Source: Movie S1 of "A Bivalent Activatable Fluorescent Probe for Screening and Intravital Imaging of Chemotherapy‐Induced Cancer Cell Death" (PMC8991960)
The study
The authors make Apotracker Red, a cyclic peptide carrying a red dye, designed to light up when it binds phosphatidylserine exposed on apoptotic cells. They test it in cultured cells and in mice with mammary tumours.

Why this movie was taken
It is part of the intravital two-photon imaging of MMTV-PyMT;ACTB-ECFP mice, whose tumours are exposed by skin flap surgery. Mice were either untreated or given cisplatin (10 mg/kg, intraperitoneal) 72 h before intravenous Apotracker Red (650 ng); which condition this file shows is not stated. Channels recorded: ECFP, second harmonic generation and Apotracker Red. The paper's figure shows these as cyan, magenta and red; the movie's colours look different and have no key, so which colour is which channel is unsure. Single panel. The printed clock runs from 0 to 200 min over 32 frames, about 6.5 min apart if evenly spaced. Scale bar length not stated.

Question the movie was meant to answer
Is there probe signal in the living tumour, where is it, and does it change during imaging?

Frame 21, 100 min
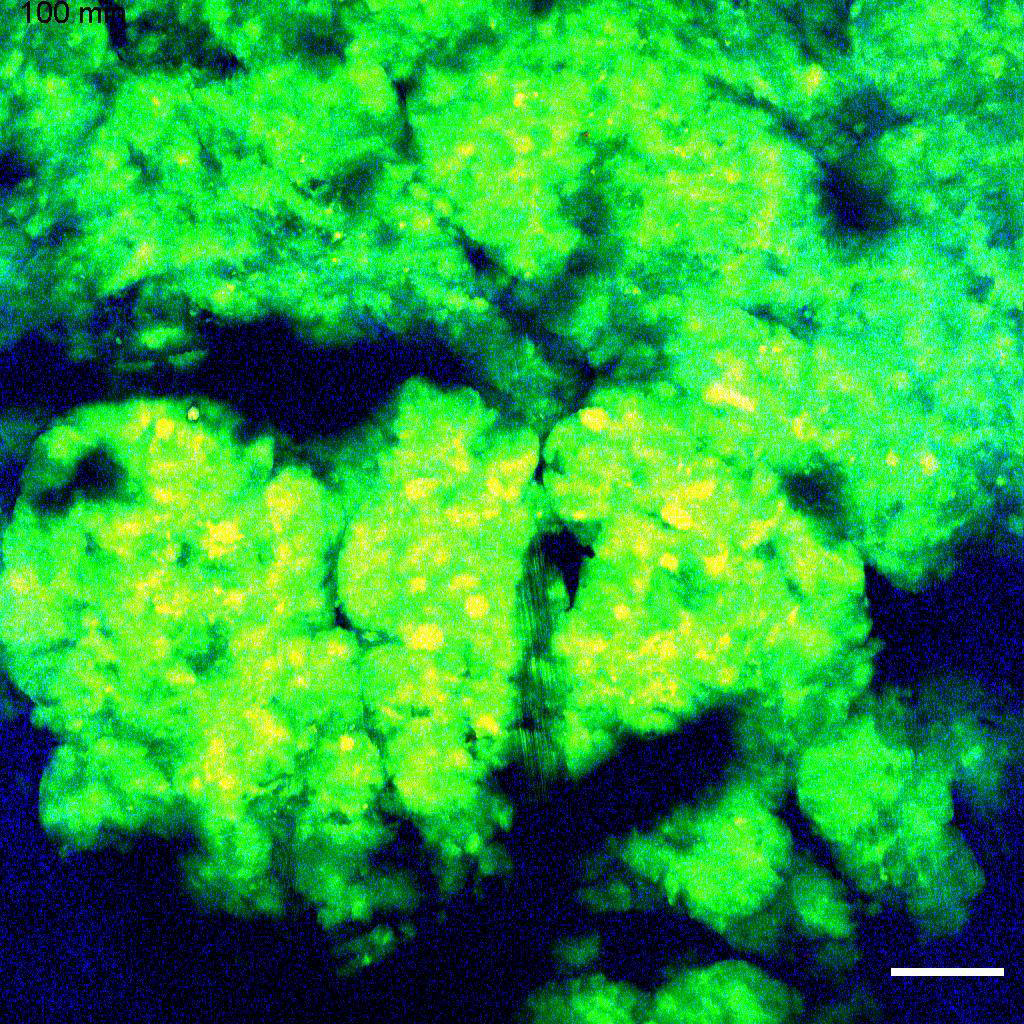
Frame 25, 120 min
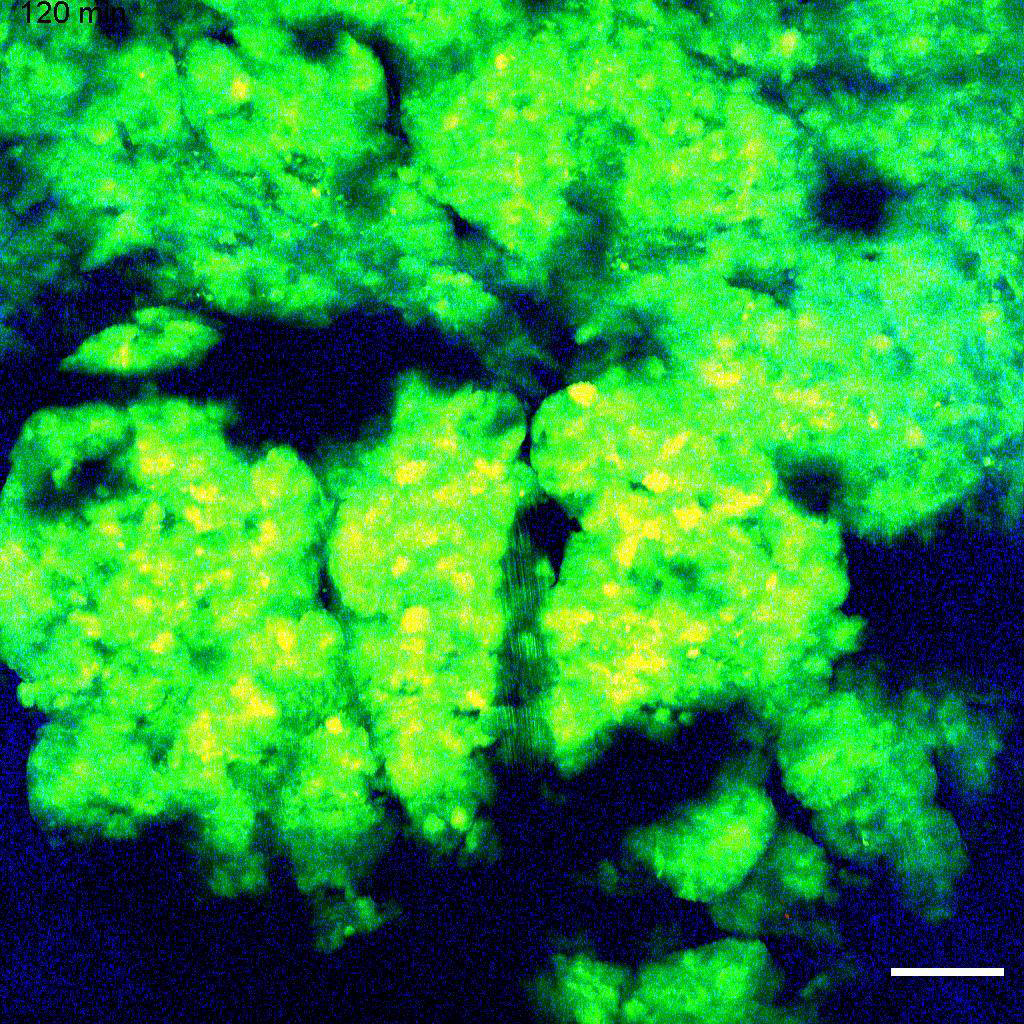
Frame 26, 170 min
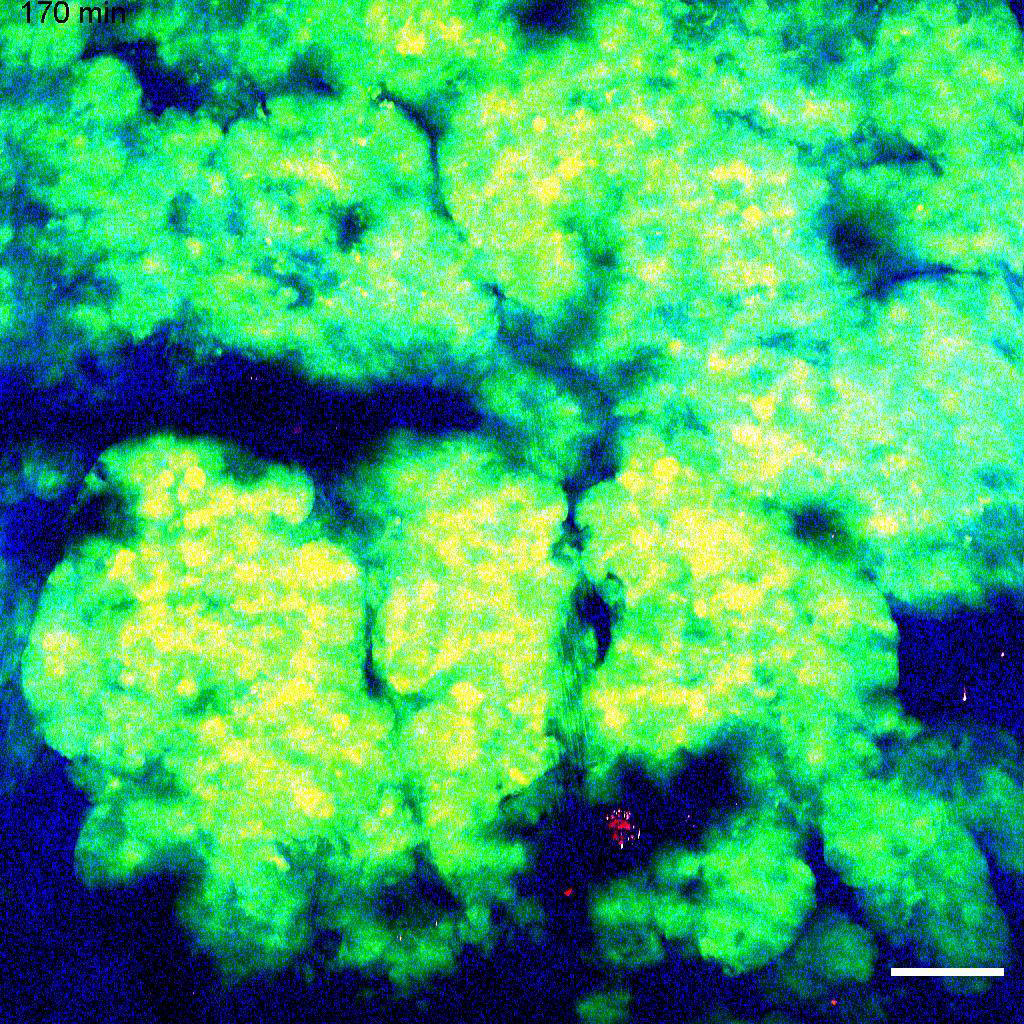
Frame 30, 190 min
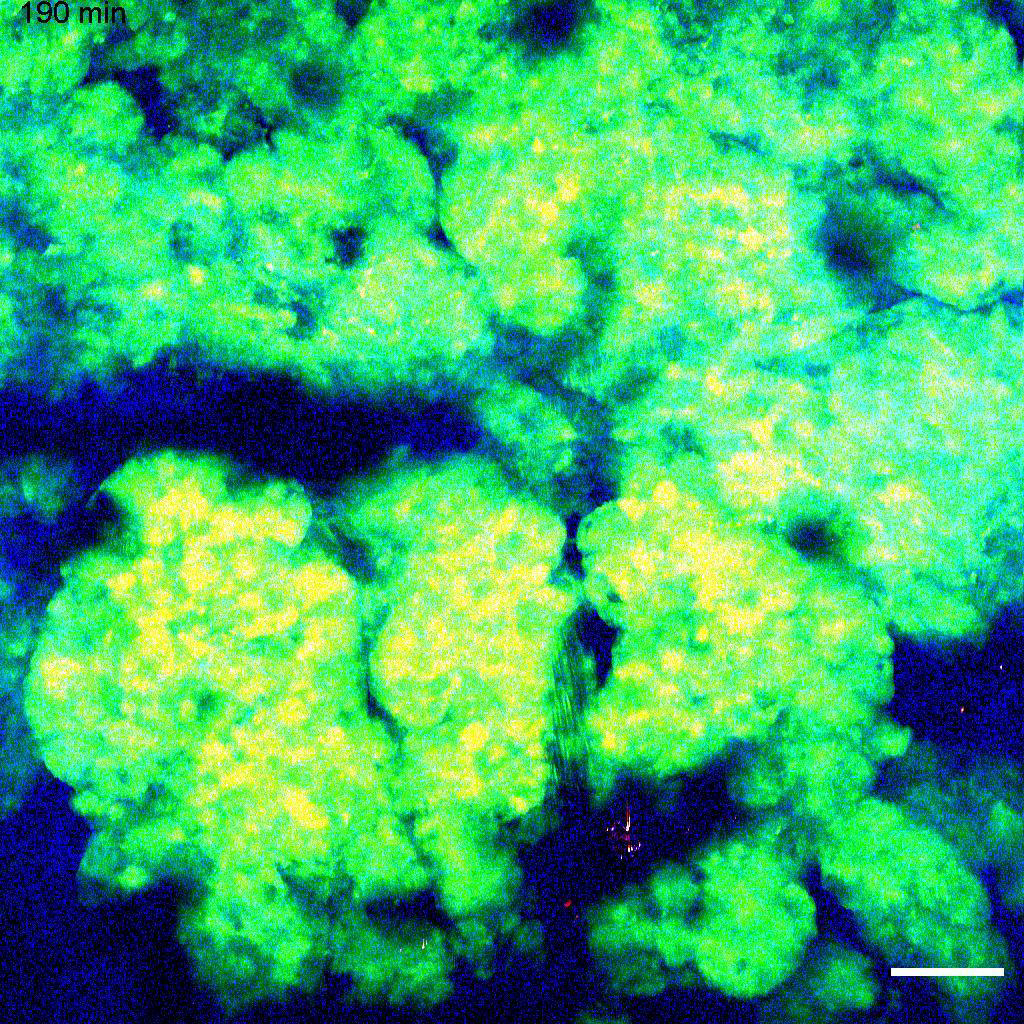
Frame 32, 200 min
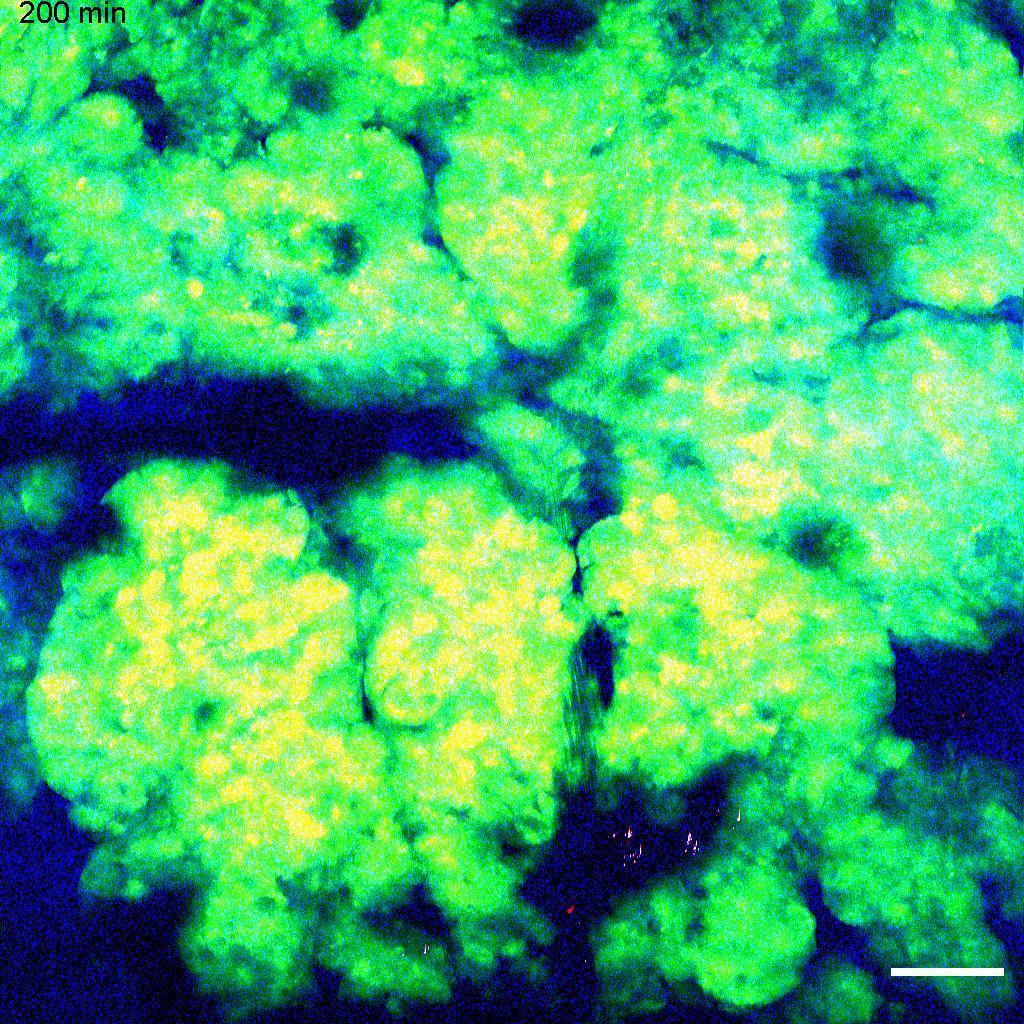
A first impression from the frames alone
A probe-selective granule cluster fades while a nearby granule keeps most of its brightness. Seen: at 170 min compact granules, bright mainly in the presumed Apotracker Red channel, sit in the gap. They fade almost completely by 200 min, while an isolated granule with similar spectral character nearby stays bright and compact. General bleaching or a field-wide focus change should have dimmed both. Known: an apoptotic cell exposes phosphatidylserine and breaks into bodies that can disperse or be degraded in phagocytes. Inference: a labelled remnant may be breaking up, being digested or losing its probe. A thin cluster leaving focus or local photodamage would look similar. The 50 min jump in the clock hides how the cluster arose.

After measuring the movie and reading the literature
Fading red cluster may be laser damage
One red cluster in a tumour gap fades within half an hour while one nearby red dot stays bright, but its rim shines in every colour channel and short-lived red patches also occur in an untreated tumour, so laser damage is more likely than clearance of a dying cell, though neither is proven.

The observation holds for one cluster and one granule in one movie. Between 170 and 200 min the red-only core loses about 94% of its signal, dimming in place, and 9 of 9 threshold settings show the loss; the granule loses about 22% and tissue does not dim. One correction: the cluster's rim does not vanish. It is a ring of narrow points bright in the ECFP, second-harmonic and probe channels, and it keeps more than half its red signal.

What is missing comes first. The cause is untested: there is no z-stack, dye-free tumour, power log or phagocyte marker, and the cluster's birth falls in the 50 min clock gap.

The clearance reading is not supported. A phosphatidylserine probe should not light three channels excited at two wavelengths. All-channel points are at 0-1 per frame in 25 of 25 frames before the image brightens, and 6-11 in 7 of 7 frames after. In the untreated tumour, red bursts with scan-line tails occur in frames rich in such points. Of six red sites I inspected there, four were brief and two lasted; one lasting body sits where an eruption occurred. Brief and lasting red bodies can therefore coexist without cisplatin, so the contrast alone does not imply selective clearance.

My checks also weakened my own reading. The rim points return to the same places in 6 of 6 intervals, so they are not random flashes. In the untreated movie only 14 of 109 red patch detections lie near an all-channel point, against 6.6 expected. In the main movie the granule, and red bodies seen before the brightness step, have no such points nearby. Nothing shows that granule and cluster share an origin, and the full ring-and-core motif was seen in 0 of 2 other movies. I therefore lower laser damage to about 50%. Loss of focus has 20%: tissue slides about 8 um and new structures enter the gap. An apoptotic remnant has 15%; a 30 min fade fits corpse processing in fly embryos. Inert bright material and local bleaching share the rest.

The paper shows this cisplatin field in Figure 5b, early only, and mentions neither the cluster nor local damage. Multiphoton damage that creates fluorescence is known; another study saw no such rise at 1.1-1.2 um.

Caution: 7 of 31 frames of the untreated movie, labelled 170-200 min, are identical to the seven starting at 80 min.

Deciding test: a dye-free tumour at matched power, with z-stacks and transmitted light.

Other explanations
1. Thin object leaving focus, about 20%. FOR: about 8 um lateral drift, new tissue bulges and new specks entering the gap. AGAINST: granule about 37 um away keeps 78%; local tissue patterns correlate 0.84-0.87 with frame 26 after registration; core dims faster than its rim. No z-stack.
2. Probe-labelled apoptotic remnant digested, dispersing or losing probe, about 15%. FOR: treated mouse (field match and legend), red-only core of cell size, gradual fade, specks fixed in place. AGAINST: all-channel rim, no fragment seen leaving, no phagocyte marker; paper reports limited efferocytosis during imaging.
3. Foreign or pigmented material with stable all-channel points and a bleaching red core, without damage, about 10%. FOR: fixed specks. AGAINST: second group appears late.
4. Local bleaching of dye alone, about 5%: tissue and granule do not bleach.
Decoding artefact: not supported; no duplicated main frames, and the cluster drifts with tissue.

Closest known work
Nearest, opened in passages: PMC4208781, multiphoton irradiation creates new endogenous fluorescence, damage spots and bubbles in brain and glioblastoma cells. Same: new bright signal under multiphoton light. Differs: label-free, mostly rising signal, no fading red core with all-channel rim. Left as new: only a single unexplained instance in a dye-injected tumour.
PMC4128758, opened in passages: no autofluorescence rise after 1.1-1.2 um light in fly embryos; counts against my reading, but notes strongly absorbing pigments as an exception.
PMC7612538, opened in passages: apoptotic corpse uptake about 5-7 min, maximal acidification about 25 min in fly embryos. Timescale like this fade; there phagocytes and pH are reported, here not.
PMC7423924 (Apo-15): found, not opened.

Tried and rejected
Field-wide bleaching: rejected. Threshold dependence: 9 of 9 settings show the loss. Gross focus change: not seen, small axial shift not excluded. Fragments leaving: none seen. My own idea that rim specks are random flashes: rejected, they recur in place. My idea that s001 red patches are each tied to specks: only 14 of 109, weak. Repeated frames: none in main or s004, seven pairs in s001. A check failed and a check printed nothing; redone as checks. Searches in checks found no match for an all-channel ring.

